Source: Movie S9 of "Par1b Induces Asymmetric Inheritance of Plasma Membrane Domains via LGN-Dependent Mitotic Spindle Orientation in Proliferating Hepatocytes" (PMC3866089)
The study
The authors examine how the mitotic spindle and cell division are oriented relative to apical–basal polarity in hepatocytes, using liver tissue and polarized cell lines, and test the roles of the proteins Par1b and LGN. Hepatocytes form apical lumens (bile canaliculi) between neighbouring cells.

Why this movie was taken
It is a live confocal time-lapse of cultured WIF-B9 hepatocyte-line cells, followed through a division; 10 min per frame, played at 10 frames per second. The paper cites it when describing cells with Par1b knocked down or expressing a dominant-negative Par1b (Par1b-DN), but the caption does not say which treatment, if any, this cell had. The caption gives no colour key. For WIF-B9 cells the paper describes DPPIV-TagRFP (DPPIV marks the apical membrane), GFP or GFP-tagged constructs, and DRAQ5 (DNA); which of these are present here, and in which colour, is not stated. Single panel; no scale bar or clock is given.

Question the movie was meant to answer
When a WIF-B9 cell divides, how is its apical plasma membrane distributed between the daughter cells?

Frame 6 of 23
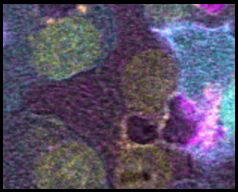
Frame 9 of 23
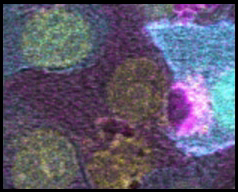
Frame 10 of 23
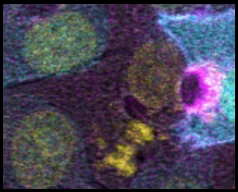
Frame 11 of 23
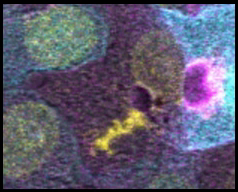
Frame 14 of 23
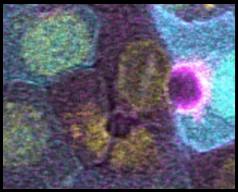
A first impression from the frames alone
A lumen-like cavity collapses as mitosis begins and refills after cytokinesis. Seen: one large dark cavity (frames 6-8) is a flattened remnant in frame 9, as the adjacent nucleus coarsens. It stays small through metaphase and telophase, then widens again by frame 17 while the daughters respread. Established: rounding mitotic cells raise cortical tension and pressure. Inference: the mitotic cell squeezes the lumen, or fluid escapes through remodelled junctions. The collapse starts before obvious rounding, so early junction leakage or reduced secretion is as plausible as squeezing. A focus shift could contribute, but the large lumen nearby does not collapse over the same frames.

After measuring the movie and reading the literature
Two neighbouring liver-cell lumens shrink and regrow
In one filmed division, the small fluid cavity beside a dividing liver-line cell loses about half its visible area as division begins and regains it afterwards, but the one larger cavity traced next door shrinks by a similar proportion and begins first, so squeezing by the dividing cell is not shown.

Cause and volume could not be tested here: there is one optical plane, no tracer and no inhibitor. What follows concerns area in that plane, in one field and one division.

The movie follows a hepatocyte-line cell dividing against a small apical cavity shared with a non-dividing neighbour. The first reader saw the cavity collapse as mitosis began and refill later, with the larger lumen nearby as a stable control. The collapse is there; the control fails.

Movie S9 is the same recording as the right panel of Movie S4, offset by two frames. Using S4's plain brightfield, the small cavity measured about 21 µm2 in frames 6-8, about 13 in frame 9 and 10-12 in frames 10-11; tracing in S9 gave the same fall of about half. Regrowth was under way by metaphase, three-quarters complete at frame 13 and full by frames 15-16.

The one larger lumen traced fell from about 49 µm2 in frame 4 to 27 in frame 8, stayed near 25 through frame 12, then grew to 54. Its loss of 46% resembles the small cavity's 48%, and its steepest fall came two frames earlier. Some seeds give a loss nearer 31%. The two traces correlate weakly (0.35, p=0.12), so a shared driver is not demonstrated.

A gross focus jump is unlikely, because the neighbour's nucleus and the image texture were stable. Changes of lumen height remain possible: fluid pockets come and go in frames 4-7.

The collapse did not repeat in either of two independent divisions measured. In the left panel of S4 the lumen fell by 27%. In HepG2 Movie S5 the saturated apical spot showed no collapse at mitotic entry.

The likeliest account, at about 45%, is ordinary canalicular shrinkage and refilling overlapping with mitosis. Spontaneous canaliculus contraction is described in other hepatocyte cultures. Two results count against it: the only WIF-B9 lumen traced through a long interphase showed no such fall, and the published rhythm of 20-30 minutes is faster. An effect of the dividing cell and a section effect each remain possible at about 22%. Against mitotic squeezing stand the early fall of the second lumen and recovery while the cell is still in mitosis.

The paper scores only inheritance of the apical membrane. Its Figure S3A shows this division from frame 9 onward, missing the fall, and gives it a different frame interval and no Par1b treatment.

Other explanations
1. In-plane section effect: lumen moves, tilts or lengthens in z with unchanged volume, about 22%. For: single plane, pockets appearing within the nuclear outline at f5-7. Against: neighbour nucleus area and texture are stable. Untested without z.
2. Squeezing or another effect of the dividing cell, including on both lumens, about 22%. For: timing f8-10, flattened shape, rounding pressure (PMC4696517, abstract only), and no half-loss in the interphase lumen traced. The left S4 lumen does fall from 64.2 to 46.8 µm2 around its division. Against: that is only -27%; the drop here precedes a visible rounded outline; regrowth is under way by metaphase; the larger lumen falls first.
3. Leak at remodelled junctions, about 6%. For: mitotic leaks in MDCK. Against: those are emphasised at telophase, when this cavity is refilling; no tracer.
4. Fluid exchange or fusion between the lumens, about 5%. They nearly touch at f6, but the large one loses about 15 µm2 at f6-7 while the small one gains about 1.

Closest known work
Nearest, PMC4867683 (opened, passages read): untreated HepaRG and human hepatocyte canaliculi open and close spontaneously every 20-30 min, with matching myosin light-chain phosphorylation. Same: a hepatic lumen shrinks and refills. Differs: not WIF-B9, no mitosis, faster. Left as new: one slower fall and refill of two WIF-B9 lumens around one mitosis, n=1 field.
PMC4743477 (opened): repeated swelling and collapsing of canaliculi in mouse hepatocyte culture, citing Reif 2015; no mitosis.
PMC11006420 (opened, passages): HepG2 canalicular area changes, fusion and actomyosin control; no link to mitosis in those passages.
PMC11744050 (opened, passages): mitotic rounding and barrier leak in MDCK; no lumen size.
PMC4696517 (abstract only): rounding MDCK cells deform confining pillars; no lumen.
No report of a hepatocyte lumen collapsing at mitotic entry appeared in the titles and abstracts returned.

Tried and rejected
Intensity-threshold segmentation failed on the large lumen and was replaced by closed polar edge tracing with five seeds, checked on overlays. First template match used the wrong scale/filter, replaced in a check. S4 f12 is unmeasurable for the small cavity (drawn circle). S9 f19 and f23 traces rejected. Neighbour-nucleus traces at f1, f14, f22 failed; f21 is seed-unstable. The left S4 u10 trace (43.5 µm2) omits a lobe. HepG2 S5 spot: 1572 px (f265), 1320 (f271), 1745 (f277), 1072 (f301, after cytokinesis, slightly below the interphase range 1169-2051); saturated label. Two further lumens at the top of the S4 right panel change visibly but were not traced, so they are not counted.

